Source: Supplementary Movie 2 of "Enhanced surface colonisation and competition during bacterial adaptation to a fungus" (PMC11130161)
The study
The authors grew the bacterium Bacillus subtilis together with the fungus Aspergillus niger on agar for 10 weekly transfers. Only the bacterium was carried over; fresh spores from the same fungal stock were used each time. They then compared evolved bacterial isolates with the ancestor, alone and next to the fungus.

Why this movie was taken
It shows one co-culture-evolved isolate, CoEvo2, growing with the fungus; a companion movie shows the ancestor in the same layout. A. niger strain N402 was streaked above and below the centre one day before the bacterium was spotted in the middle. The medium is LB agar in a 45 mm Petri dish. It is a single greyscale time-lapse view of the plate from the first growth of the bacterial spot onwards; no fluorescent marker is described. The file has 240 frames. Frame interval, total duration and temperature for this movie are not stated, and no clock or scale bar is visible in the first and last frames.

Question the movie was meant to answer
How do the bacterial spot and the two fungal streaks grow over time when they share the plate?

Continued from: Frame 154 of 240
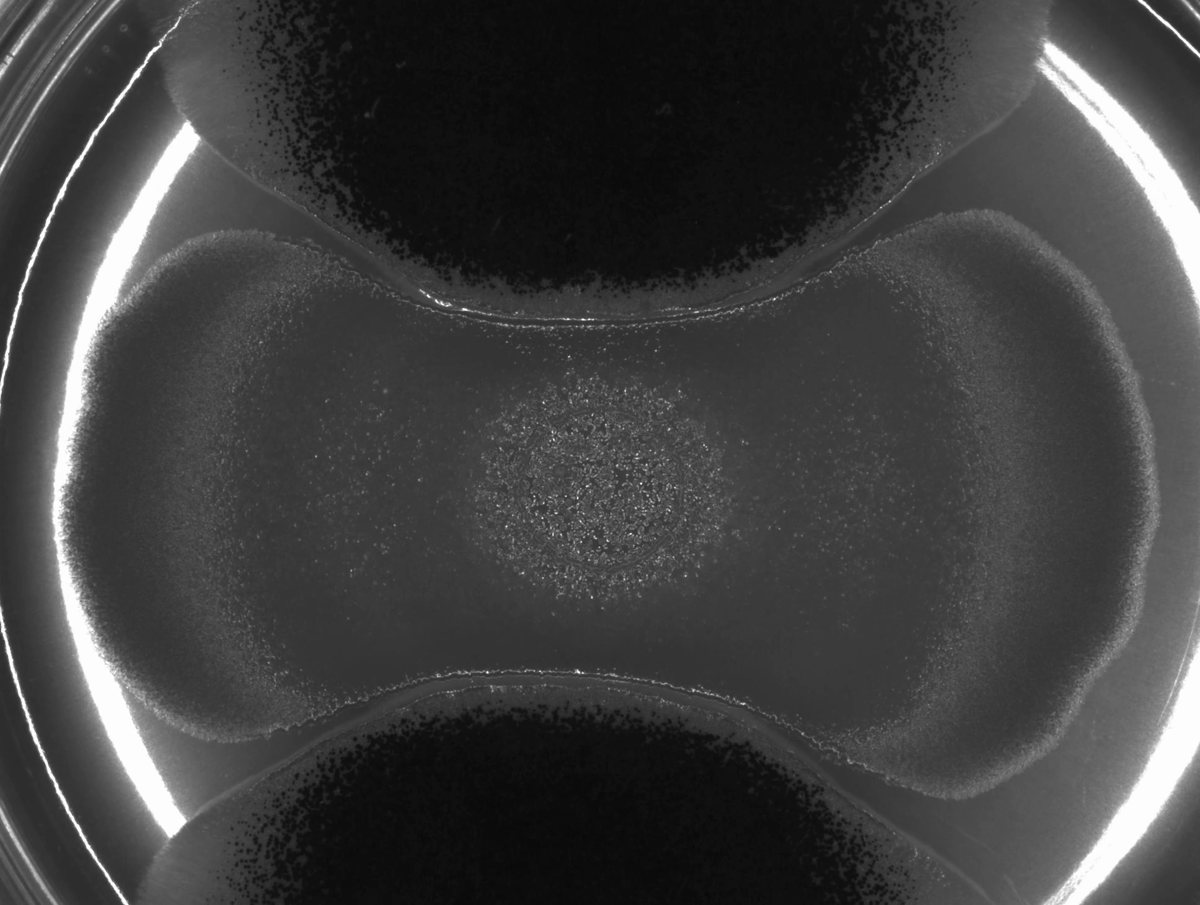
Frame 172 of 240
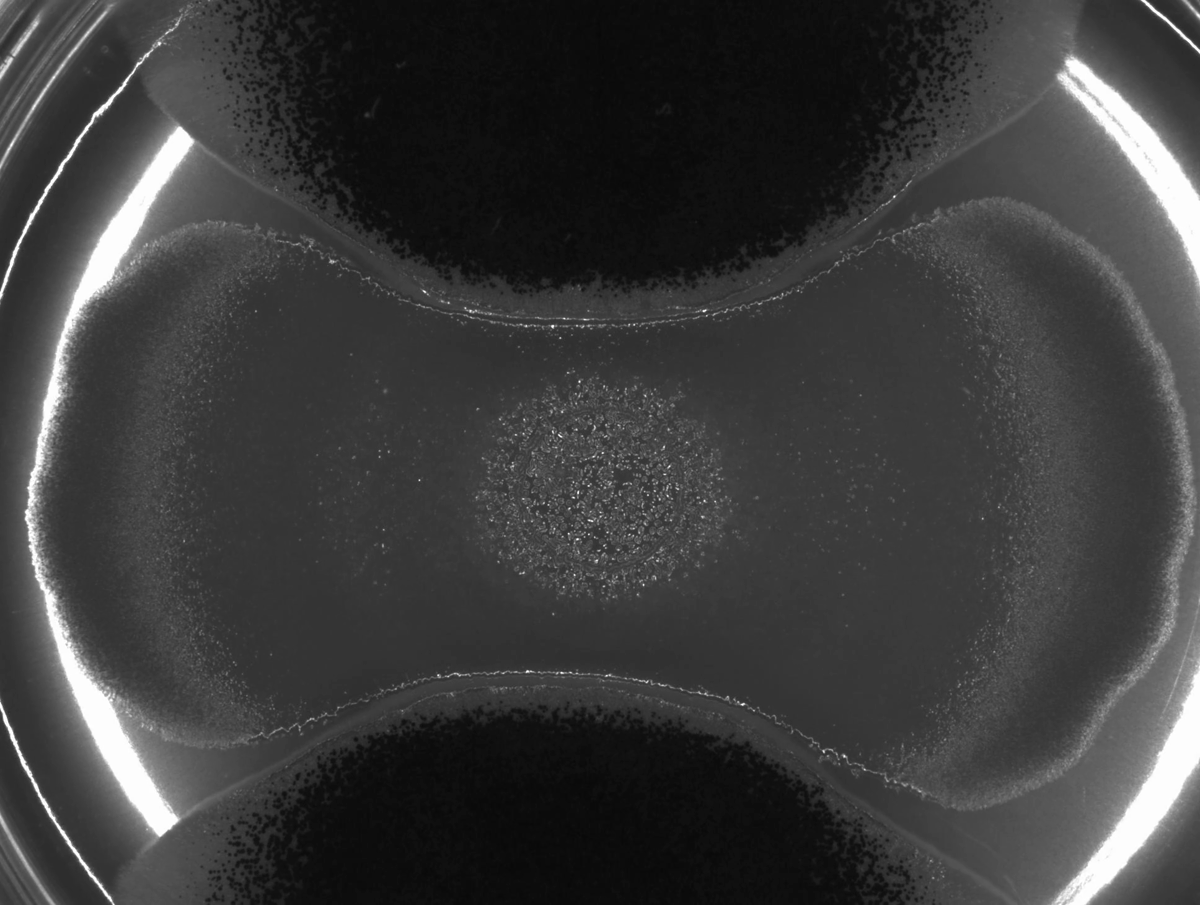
Maturation is now catching up with CoEvo2's growing edge. The free sides slow a little further, to only slightly faster than the fungal flanks, while the pale band moves outward faster, so the young lawn between edge and band narrows. The band still crosses each place about 60 frames after the edge did, as before. It gains on the edge because it repeats the quicker advance the edge made earlier, so lawn age, or a depletion that follows local growth by a set time, explains it without a new signal. In other B. subtilis biofilms, a wave of sporulation gene expression likewise follows the leading edge after a time delay (PMC12919038, a preprint), but spores cannot be seen here. Behind the band, the last scattered grains thin into smooth lawn, while the oldest disc keeps its size and its grains look coarser, so its matrix or cells remain distinct.

Both central contact fronts hold although the remaining film shrinks further. Where lobes meet the wedges, the bacterial margin is becoming a thin, beaded line and its outward creep is slow, suggesting that growth restraint is spreading along the border. The free edge farther out is gently scalloped, so expansion is locally uneven.

Fungal flanks extend and blackening follows them: beyond the bacterial border, growth and conidiation continue.

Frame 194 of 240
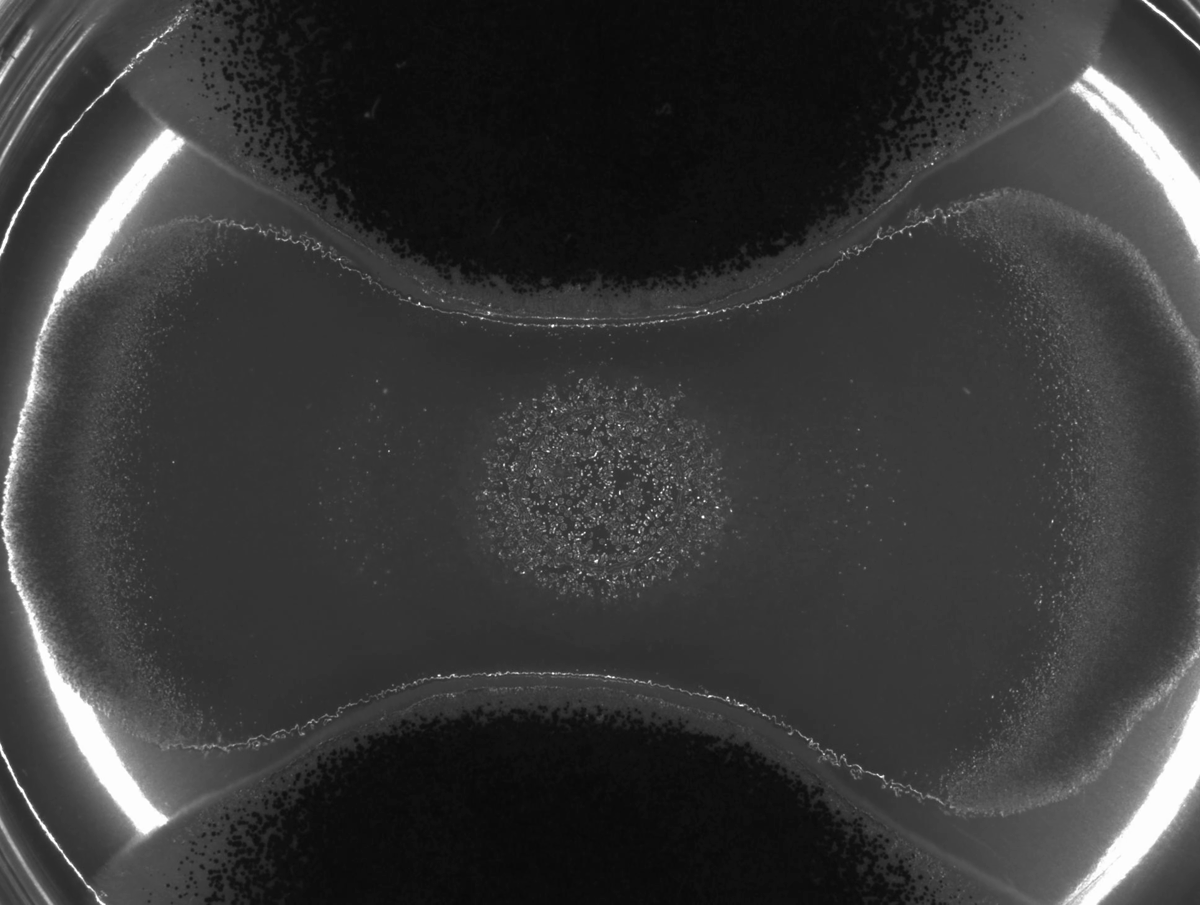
CoEvo2's lawn is maturing faster than it is expanding. The free edge that stays in view creeps outward steadily, about as fast as the fungal flanks, while the pale grainy band behind it moves more than twice as fast, so the young lawn narrows further. The band still passes each place roughly 50 to 65 frames after the edge did, so the difference reflects an edge that has slowed, not maturation that has sped up. That fits lawn age, or local depletion a set time after arrival, better than a signal reaching the whole colony at once. The opposite free edge has partly grown out of view.

The thin, beaded border extends outward around every lobe, with its outer end roughly where the pale band meets the margin. I had read this as restraint spreading along the fungal border; it may instead mark where the colony's own maturation reaches its edge and growth nearly stops. Fungal signals could hasten that.

In the oldest disc, darker gaps open between coarser grains without the disc widening, perhaps through drying, lysis or matrix contraction. The contact fronts and open wedges persist, while fungal flanks keep extending with conidiation behind them.

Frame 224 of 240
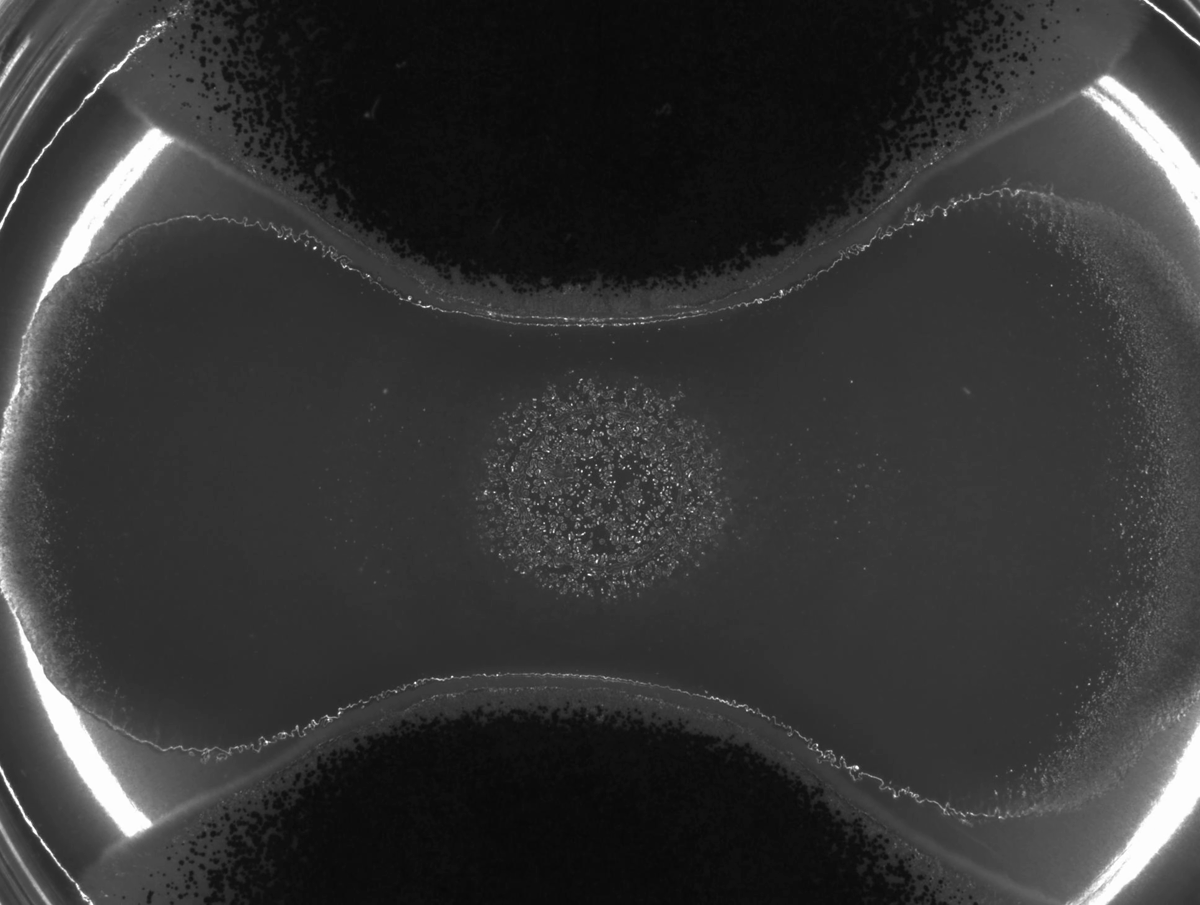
CoEvo2's maturation has almost overtaken its growing edge. Where the left free margin remains visible it only creeps, while the pale grainy band crosses most of the remaining young lawn and merges with that margin; on the opposite side the band also moves outward, though the edge there is mostly out of view. The band still trails the edge's earlier passage by roughly 50 to 60 frames, so it catches up because the edge has slowed. The lawn left behind turns smooth and dark. Depleted nutrients or accumulated products are probably ending growth, and sporulation or lysis could accompany this, but neither is resolved.

The thin border now continues around the left lobes onto margin facing the dish wall rather than the fungus. This strengthens the view that it marks the colony's own maturation, although conditions near the wall may contribute. Its newest stretch is smoother than the beaded part.

The fungal flanks still extend slightly, with conidiation behind them, but the contact fronts and open wedges barely change. Renewed fungal advance does not follow the slowing of bacterial growth, so an inhibitor or depleted zone may outlast it. The oldest disc keeps its size and coarse grain.

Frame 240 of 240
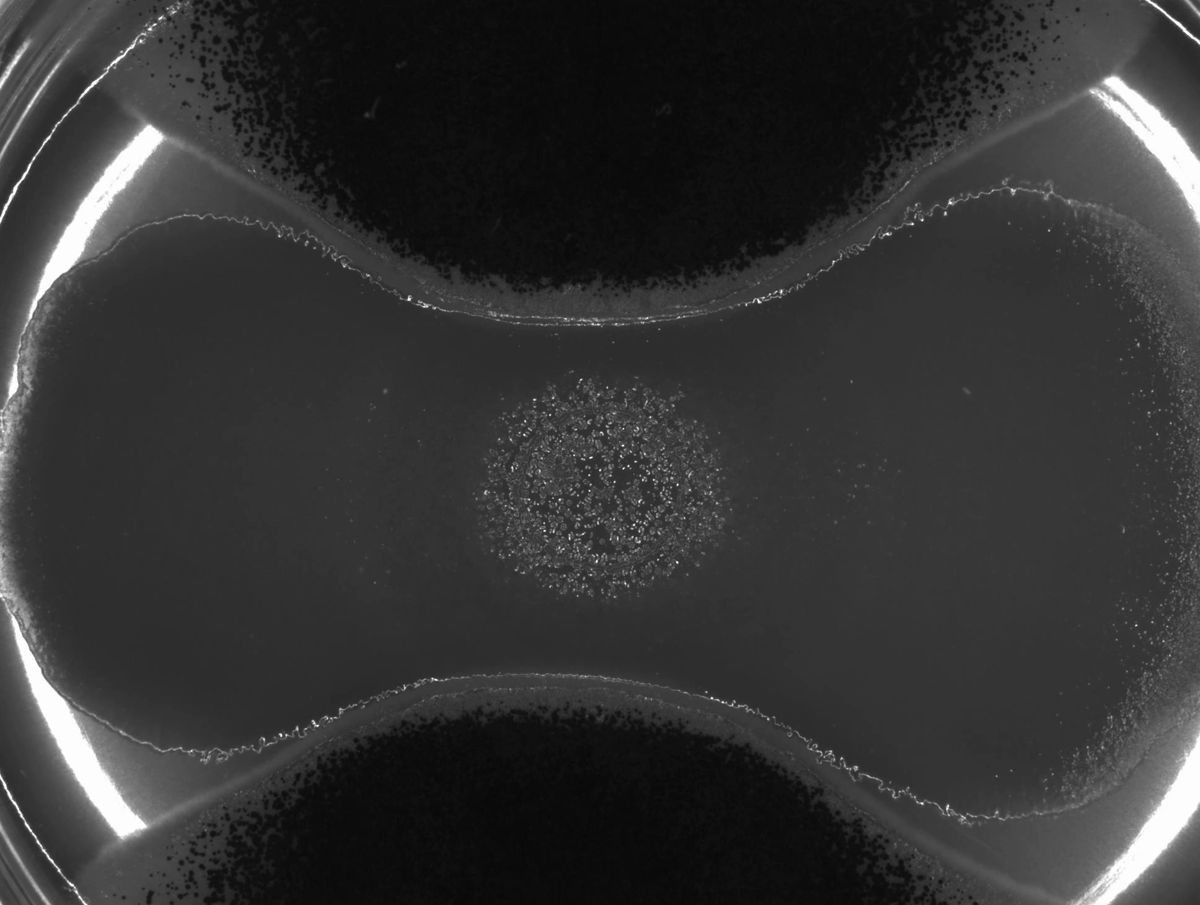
CoEvo2 ends the movie as a mostly mature colony whose expansion has nearly stopped. The visible free margin on the left barely moves, while the grainy transition zone behind it shrinks to a narrow strip and the lawn it leaves turns smooth and dark. On the opposite side the zone also moves outward, thinning into scattered grains, but the true edge is mostly out of view. Both sides mature alike, as expected if lawn changes at a set age or after local depletion. Exhausted medium or the nearby dish wall may be what slows the edge. Sporulation or lysis remains a guess. The oldest disc keeps its size and coarse grain.

The fungal flanks and their conidial zones show little further change, so both partners are now slow. The contact fronts and open wedges persist to the end: CoEvo2 holds the middle and curves around the streak tips, but neither organism overgrows the other. Inhibitor and depletion remain unseparated. The companion movie ends very differently. The ancestor's colony reaches only about 1.7 times its spot's width, while the streaks grow past it and meet on both sides. Its streaks began larger and darkened sooner, so this pair of plates suggests, but does not prove, that evolution changed the outcome.

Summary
B. subtilis* CoEvo2 spreads by growth, perhaps helped by surfactant, while *A. niger* extends hyphal tips and conidiates behind them. No clock is visible, so times are frame numbers. From frames 1 to 29 the spot filled and began expanding, while the older streaks advanced and began darkening. Liquid films formed at the fungal margins. CoEvo2 met the upper streak's film at about frame 37 and the lower one's at about frame 45, and both facing fronts then stalled. Its free sides kept growing, at a pace that roughly halved between frames 50 and 170, reaching nearly six times the original spot's width by frame 124, and its lobes curved past the streak tips. Fungal flanks extended more slowly, with blackening behind them, probably melanised conidia, but margins near the bacteria were restrained. From about frame 124 to 240 a grainy band moved outward through the colony, leaving smooth, dark lawn. It crossed each place about 60 frames after the edge had, so it nearly caught the edge as expansion slowed. A diffusible inhibitor, such as a lipopeptide, or nutrient depletion could explain the local fungal restraint.

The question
The movie answers the growth question clearly for CoEvo2. The round spot (frame 1) becomes a broad colony pinched between two stalled fungal fronts (frames 56 and 124). It then fills most of the open agar sideways, while both streaks widen away from it (frame 172). At the end the contact fronts and the open wedges beside the lobes remain, with no visible overgrowth (frame 240). The right free edge is mostly out of view late on, so its final position is uncertain. In the companion movie the ancestor grows to only about 1.7 times its spot's width and the streaks meet on both sides of it. The facing fungal fronts still stall there, with a film, across open agar. The clearest difference is therefore how far the bacteria spread and claim the plate, not whether they can restrain nearby hyphae. The ancestor's streaks started larger and darkened sooner, and there is one plate of each, so the movies suggest an effect of evolution but do not prove it. Neither shows the mechanism of restraint.

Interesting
First, hyphae slow across open agar, forming oblique margins (frames 73–124), and the fronts hold after the film mostly fades. The ancestor's plate shows restraint and film at a distance too. This suggests a lasting diffusible inhibitor or depleted zone. Pure surfactin blocks *A. niger* growth in other work (PMC12941012), but nothing here reports it. I am confident of the restraint, not its cause. Test surfactin- and plipastatin-deficient mutants, map metabolites by imaging mass spectrometry, and add nutrients to the gap.

Second, the grainy band follows the edge's earlier path at a near-constant delay, and smoothing comes roughly 35 to 40 frames early beside the lower streak. Lawn age, or depletion a set time after local growth, may trigger sporulation, lysis or matrix change, perhaps hastened by the fungus. In other *B. subtilis* biofilms a sporulation wave trails the leading edge after a delay (PMC12919038, a preprint). I am confident of the delay, unsure of the band's meaning. Image sporulation and matrix reporters with a viability stain, with and without fungus.

Third, a coarse disc about one and a half times the inoculum's width persists while surrounding lawn smooths (frames 172–240). Early cells may have made a lasting, different matrix. I am moderately sure. Sample centre and periphery for matrix, spores and mutations, and test matrix mutants.

